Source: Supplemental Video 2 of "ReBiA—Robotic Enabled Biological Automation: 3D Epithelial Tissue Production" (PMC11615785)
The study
The authors built a dual-arm robot system (ReBiA) that carries out cell culture and tissue engineering steps, and compared tissue models made by the robot with models made by hand. One of these is a human airway tissue model: primary human airway fibroblasts and airway epithelial cells from donor tissue, seeded on a decellularized piece of pig small intestinal submucosa and grown at the air-liquid interface.

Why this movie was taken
To check a living airway model after about three weeks of maturation at the air-liquid interface. It is cited in the methods for making the models by hand, but whether this particular model was made by hand or by robot is not stated. Single grey-scale panel, transmitted-light microscopy with a high-speed camera; no fluorescent marker is described. No clock or scale bar is visible in the frames supplied, and the frame rate and scale are not given. About half of the 999 frames are repeats.

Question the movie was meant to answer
What, if anything, moves in the matured tissue, where, and in what way?

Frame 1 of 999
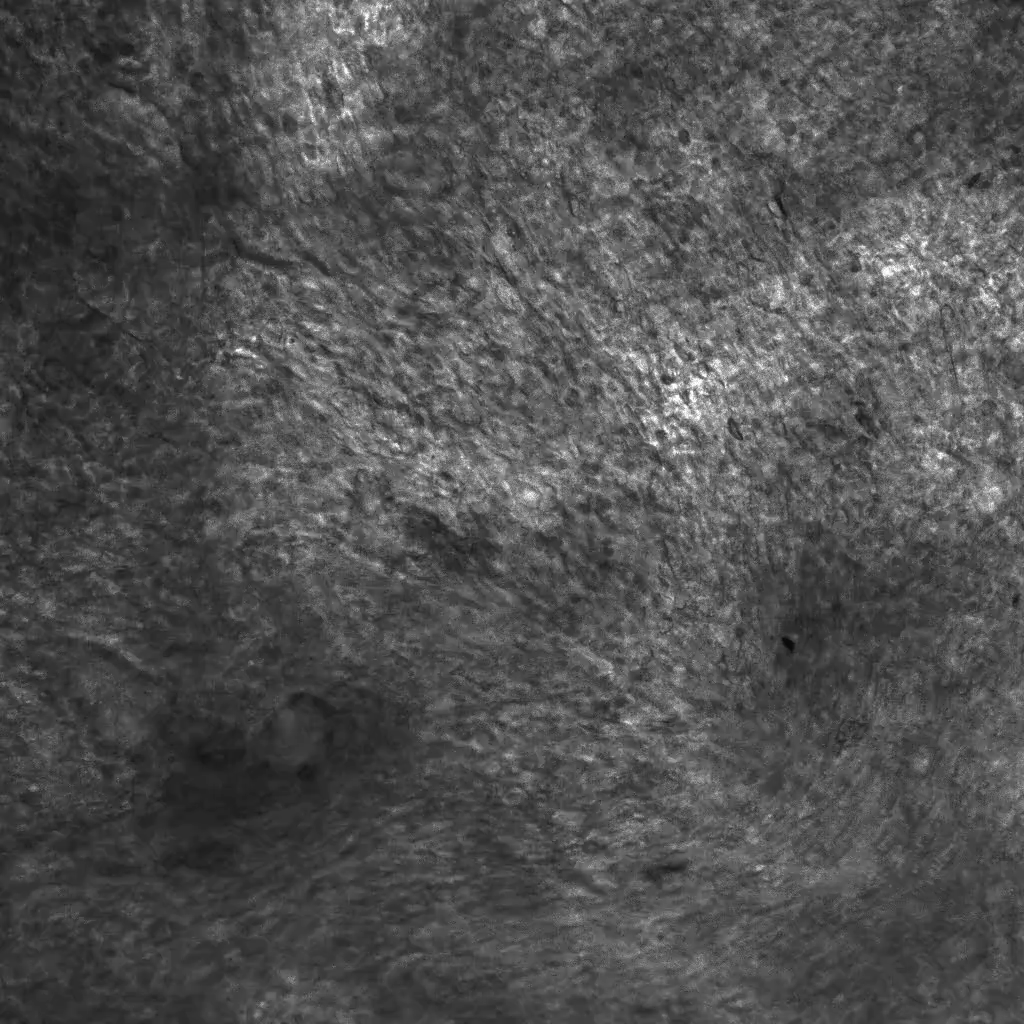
This is a rebuilt airway wall: human airway epithelial cells lie on a decellularized sheet of pig intestinal submucosa, with airway fibroblasts supplying the connective-tissue side. In other air-liquid interface cultures, exposure to air drives basal cells to differentiate over about three weeks into a pseudostratified layer of secretory cells, which release mucus, and multiciliated cells. Each multiciliated cell carries a couple of hundred motile cilia whose dynein motors slide microtubule doublets, bending the cilium several to some twenty times a second at body temperature. When neighbouring cells align their strokes, they sweep mucus along. The high-speed camera tests whether this tissue has reached that state, since beating would show as rapid, local, repeating flicker.

At this moment the tissue forms a continuous, dense sheet with no obvious bare gap. Fine cell-scale grain covers much of it, probably the packed epithelium, and aligned streaks that curve across the lower part probably come from collagen and fibroblasts beneath, because transmitted light sums all layers. Patchy brightness and a dark, blurred area suggest uneven thickness or folding. A few small dark bodies could be shed cells or debris at the surface. No individual cilia can be resolved, so one still frame cannot say whether ciliated cells are present or beating.

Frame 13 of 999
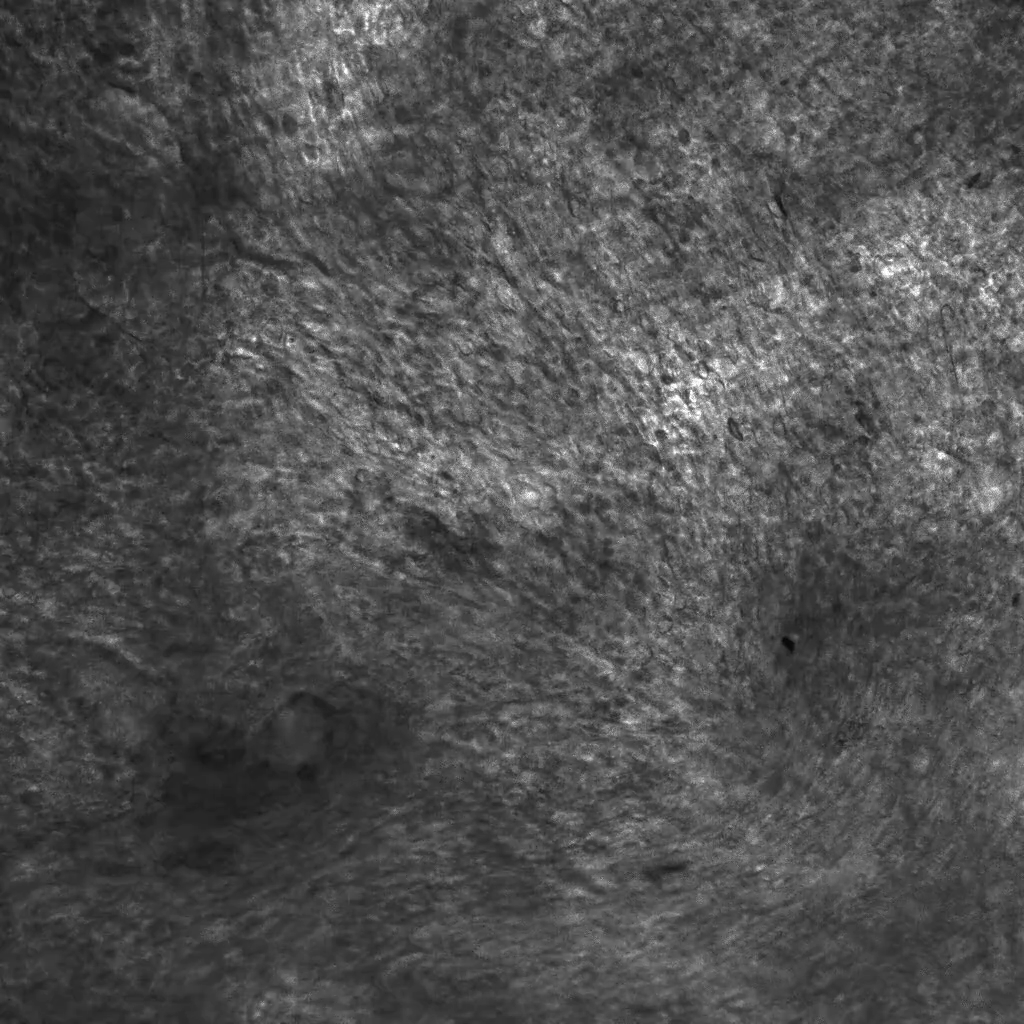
The tissue holds its place while its finest grain keeps changing, which is what beating cilia on an anchored epithelium would produce. The dark bodies, the curved fibre streaks and the folded, blurred region stay where they were, so neither the sheet nor its matrix is drifting or contracting visibly. Within the brighter epithelial patches, small light and dark specks subtly change shape and intensity from moment to moment without travelling in a consistent direction. Cilia bending back and forth would probably deflect the transmitted light this way, faster than cells could crawl or reshape.

This is only suggestive: no cilium is resolved, no repeating cycle can be read off so few moments, and camera noise or compression could add to the flicker. The dark bodies also show no net movement, so there is no evidence yet of mucus being swept along; they may be stuck to the surface or lie below it.

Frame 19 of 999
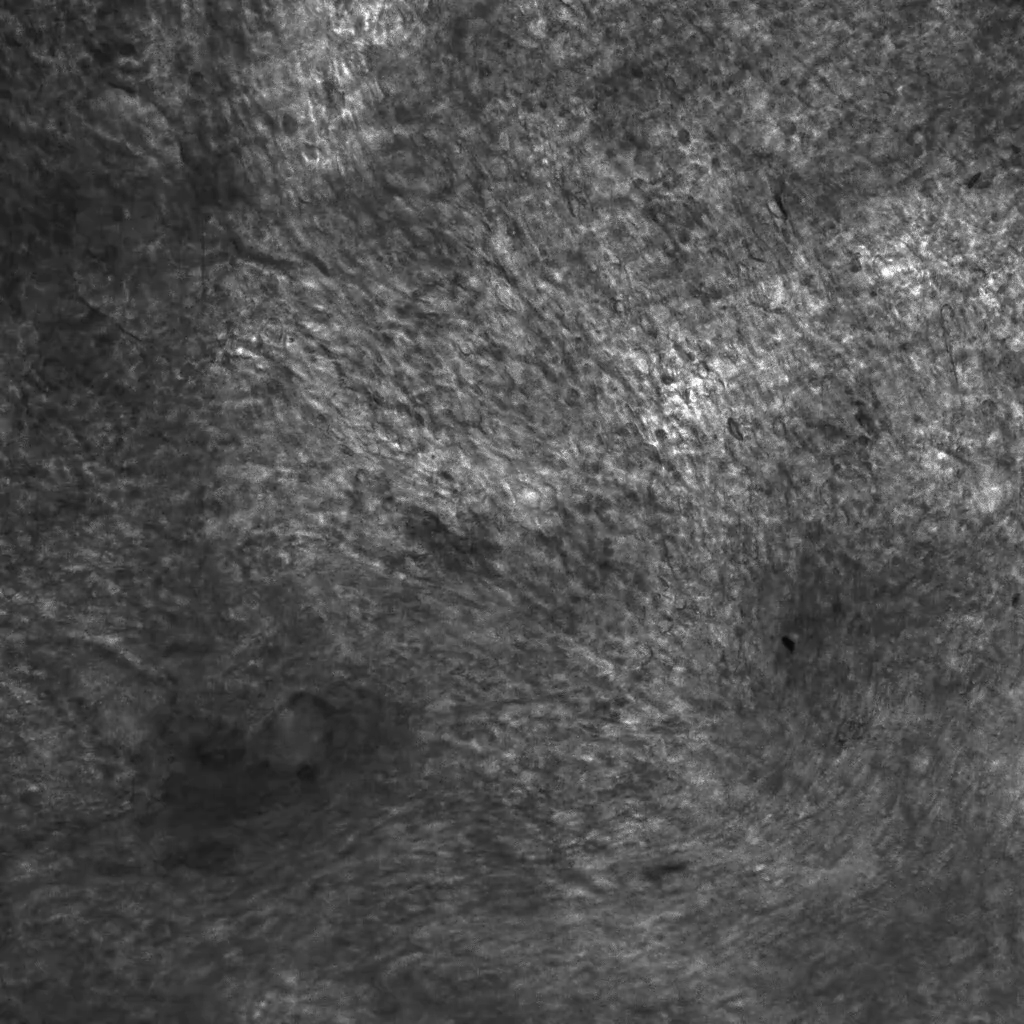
The airway tissue shows no new event over these few frames; the epithelium stays anchored while only its finest texture fluctuates. The dark bodies, the thin hairpin-shaped fibre and the blurred fold all keep their positions and outlines, so nothing is being carried along and the sheet is not contracting. Because the background is so steady, bulk tissue movement is a poor explanation for the flicker, which leaves small, local motion at the surface, probably ciliary beating, or noise.

The specks change most within the bright epithelial patches on the side with the hairpin fibre. That could mark a cluster of multiciliated cells, but brighter areas also fluctuate more from camera noise alone, so this does not yet map ciliated cells. The still bodies do not rule out beating either: debris embedded in mucus or lying below the cilia would stay put. A patch brightening and dimming repeatedly at a steady rhythm would be stronger evidence.

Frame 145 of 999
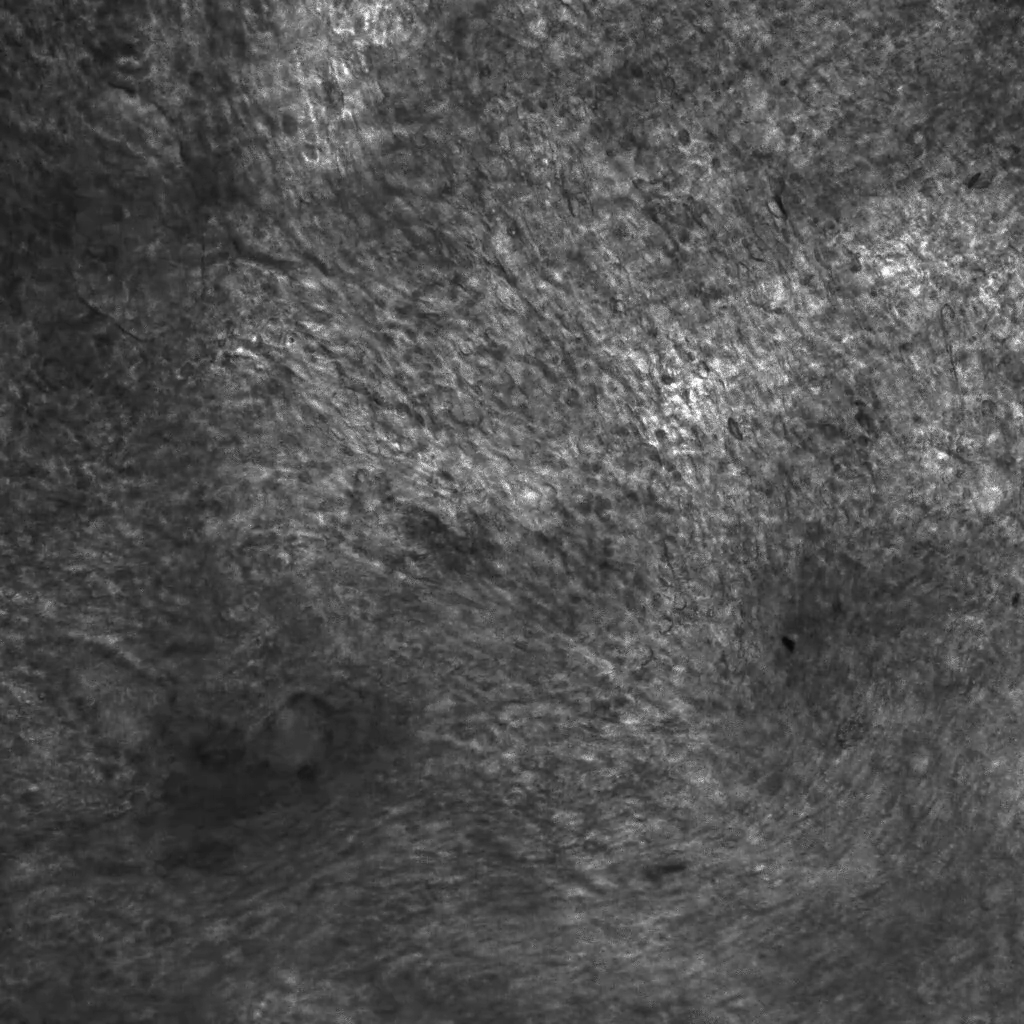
The airway epithelium is beating. Fixed spots smaller than a cell brighten and darken about once every 37–40 frames, roughly three cycles in this stretch, over much of the sheet. Multiciliated cells are the likely source, because each cilium bends and then returns to its starting position, leaving a rhythm without net movement. Camera noise has no preferred rate. Vibration would carry the hairpin-shaped fibre and dark bodies with it, yet they stay put, and lamp flicker would make the whole sheet pulse together, yet it does not. No single cilium is resolved.

The rhythm is clear in bright and moderately bright tissue but not in the dark, blurred fold, where too little contrast survives to say whether cilia beat. The dark bodies are not carried along although tissue around them beats. In other bronchial cultures cilia move mucus at up to about 200 micrometres per second (PMC5799192), so these bodies are probably embedded, stuck or below the surface.

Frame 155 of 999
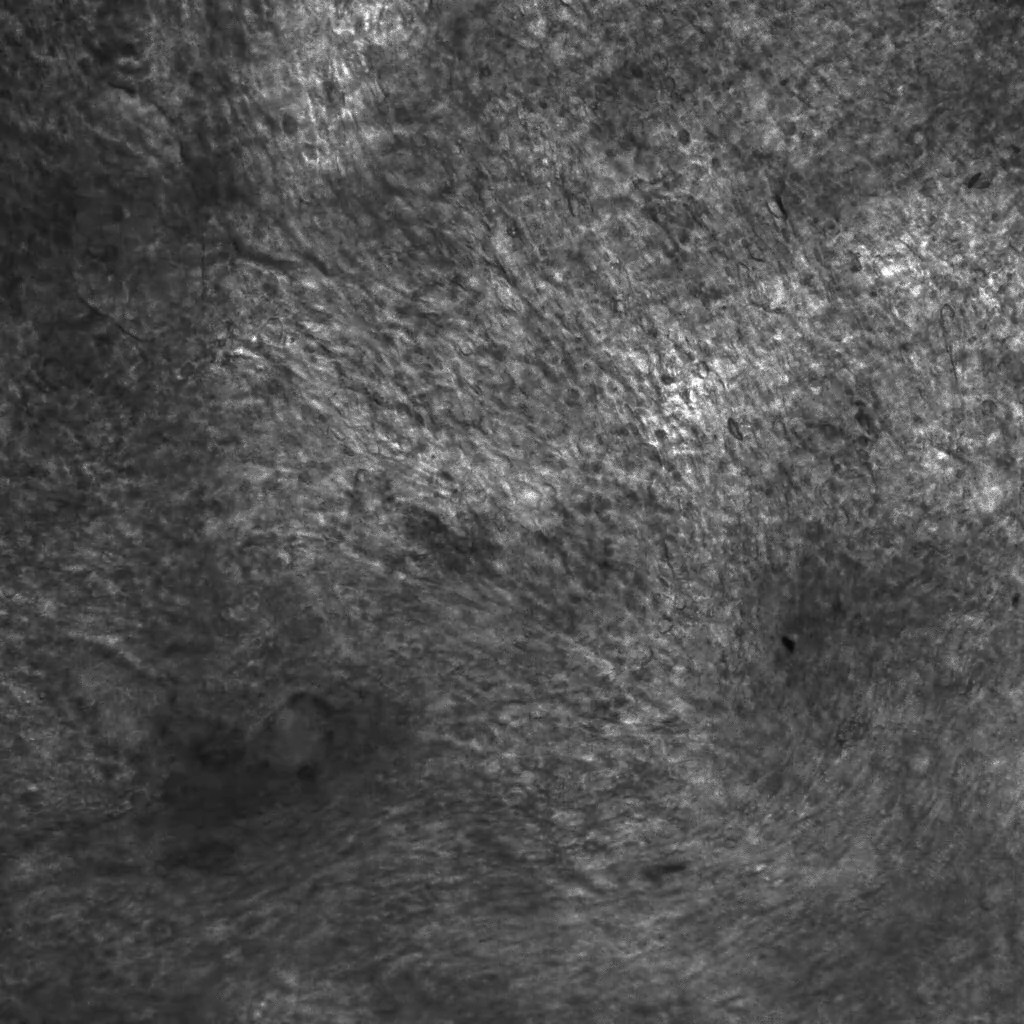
The airway epithelium passes through only about a quarter of a beat here, so the cilia are caught within part of a stroke. Small specks in the bright middle patch change contrast, as expected where the rhythm set out earlier is strong, while the cell-sized dark spots and the lens-shaped body beside them keep their outlines and positions. The cells themselves are not visibly crawling, rounding up or being shed; what moves is smaller than a cell, probably cilia at their apical surface.

The bright tissue near the hairpin fibre fluctuates about as strongly as the middle patch, so active multiciliated cells are probably spread over both areas rather than gathered in one cluster. Part of the speck-to-speck change is still noise, and so short an interval cannot separate the two.

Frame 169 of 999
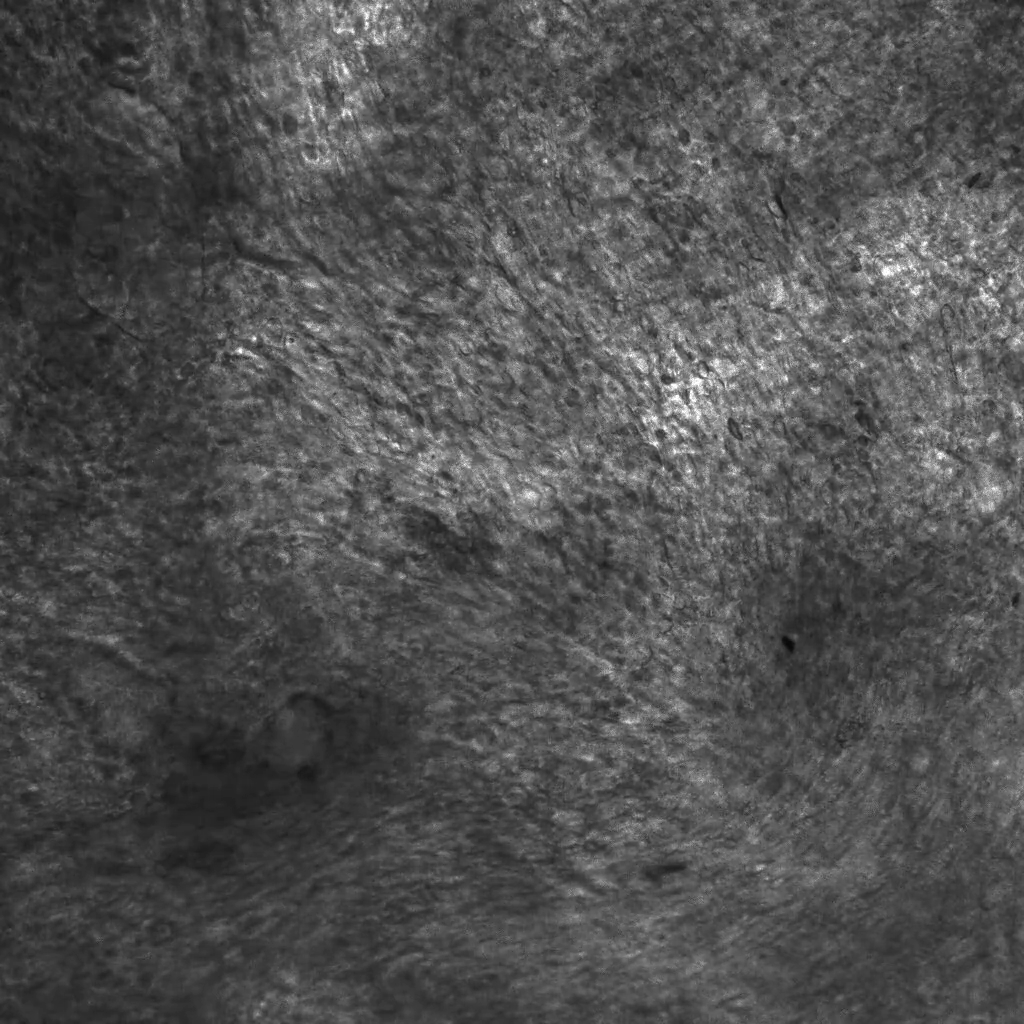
The airway epithelium advances about a third of a beat. Within the middle patch some fine spots darken while others brighten, so cilia there are probably at different points of their stroke. The cells stay anchored, and the lens-shaped body, the dark bodies and the hairpin fibre hold position, which fits structures that bend and return rather than crawling cells.

One further point concerns coordination. In intact airway, cilia on neighbouring cells beat slightly out of phase, so waves of bending pass over the surface and help move mucus (PMC11444503). No band of changing contrast is seen travelling from cell to cell here. That does not show that the groups are poorly aligned: a third of a cycle is too short to follow a wave, and the weak contrast of this thick tissue could hide one.

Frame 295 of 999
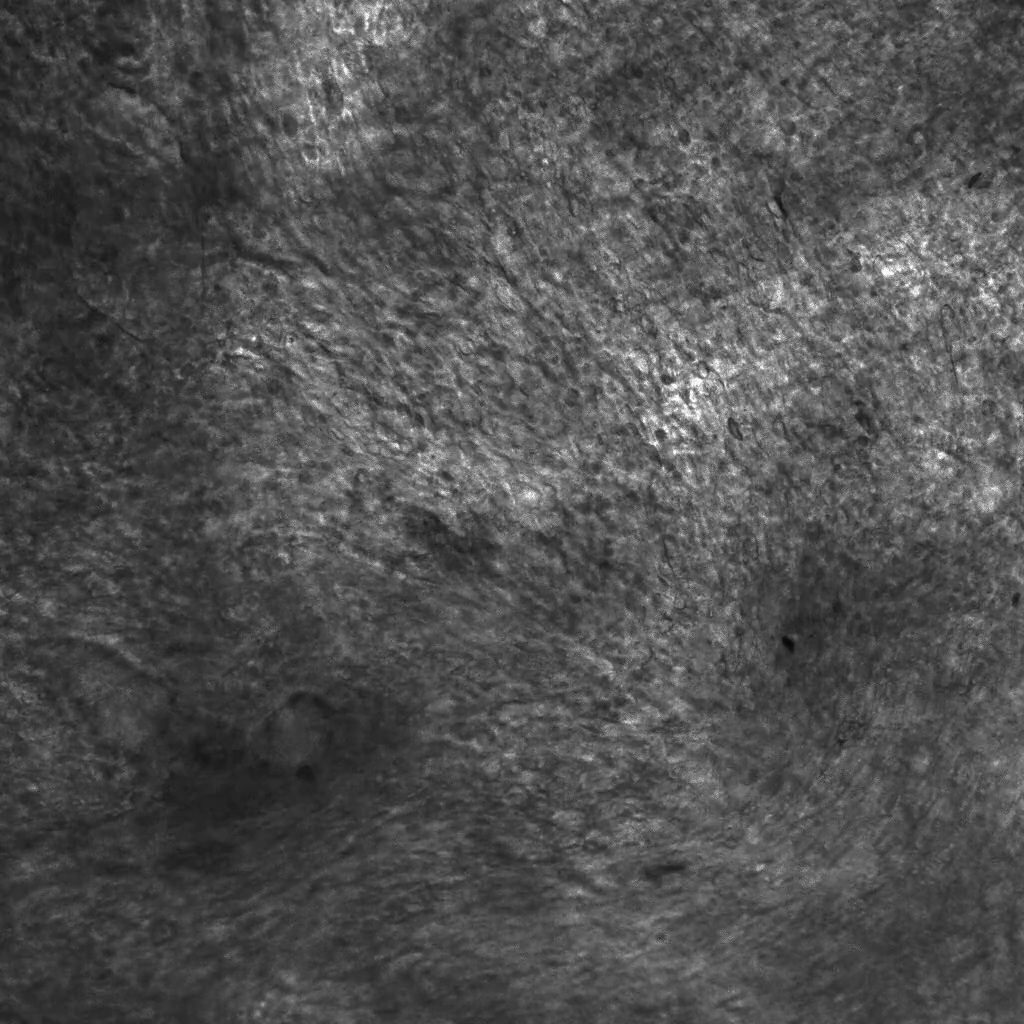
The airway epithelium keeps beating through about three more cycles at an unchanged rate of roughly 37–40 frames each. The dynein motors therefore appear to run steadily, without a pause or a visible change in strength. The strongest spots stay in the same places, as they should if each belongs to an anchored multiciliated cell, while the cell-sized dark spots, the lens-shaped body and the hairpin fibre do not move.

One larger structure moves with the beat. In the bright, striped patch beside the sheet's dim margin, on the far side from the hairpin fibre, a ragged dark body about the size of the cell-sized spots rocks from side to side about once every 38 frames, by less than a tenth of its width. Cilia beneath or beside it are probably pushing it; it could be a shed cell, a clump of mucus, or part of a ciliated cell itself. It returns after each swing, so this is rocking rather than clear transport.

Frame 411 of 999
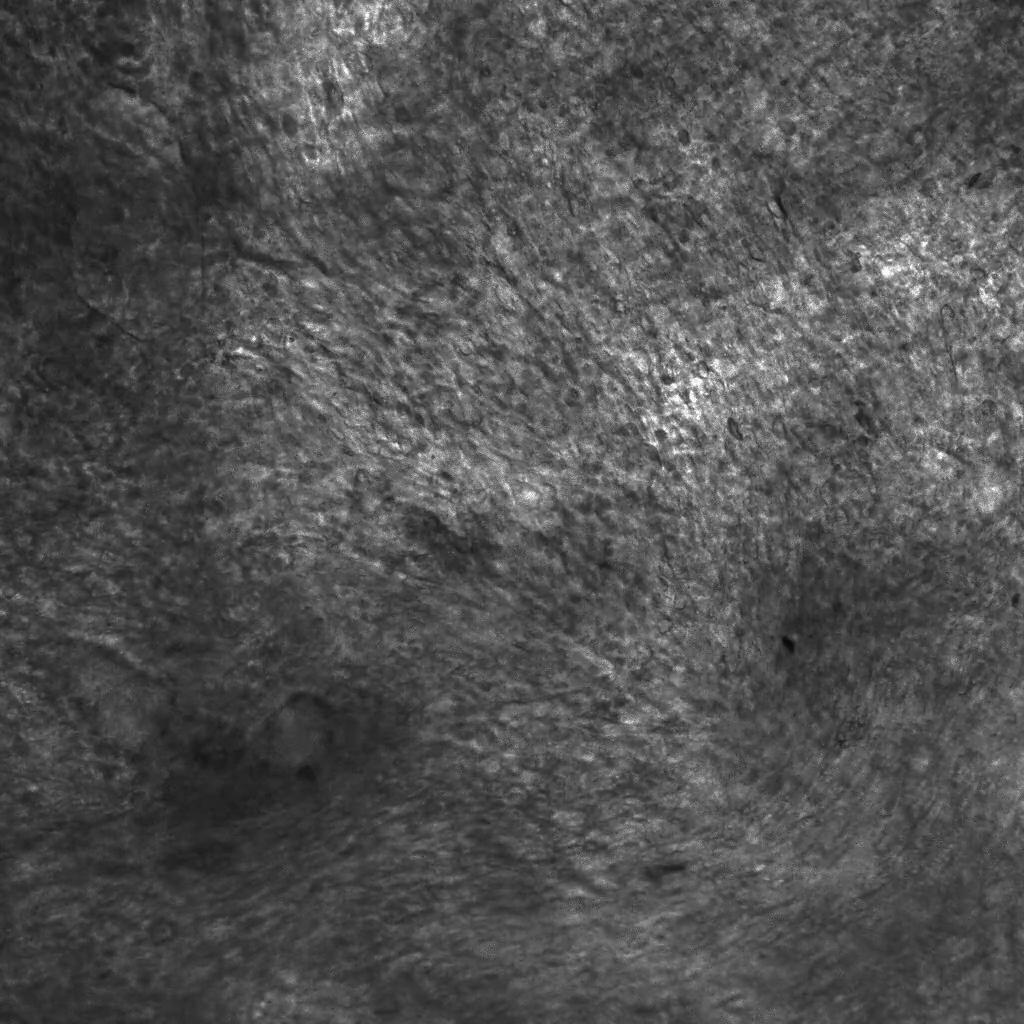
The airway epithelium beats on through about three cycles, and the ragged dark body in the striped patch keeps rocking in place. The dark bodies, the lens-shaped body and the hairpin fibre keep their places and outlines, so cell shedding, crawling and matrix contraction remain undetected; apart from the rocking body, the visible motion is finer than a cell.

The beating spots do not share one rate. With about ten cycles now recorded, spots close together tend to beat at similar rates and distant spots differ. That is what many separate multiciliated cells would give, each setting its own beat but loosely coupled to nearby cells through the fluid. One vibration or lamp driving the whole field would give a single rate.

Clear mucus without particles would give almost no contrast in transmitted light, so cilia could be moving fluid past these fixed bodies unseen. Beating is shown; whether the tissue clears mucus is still open.

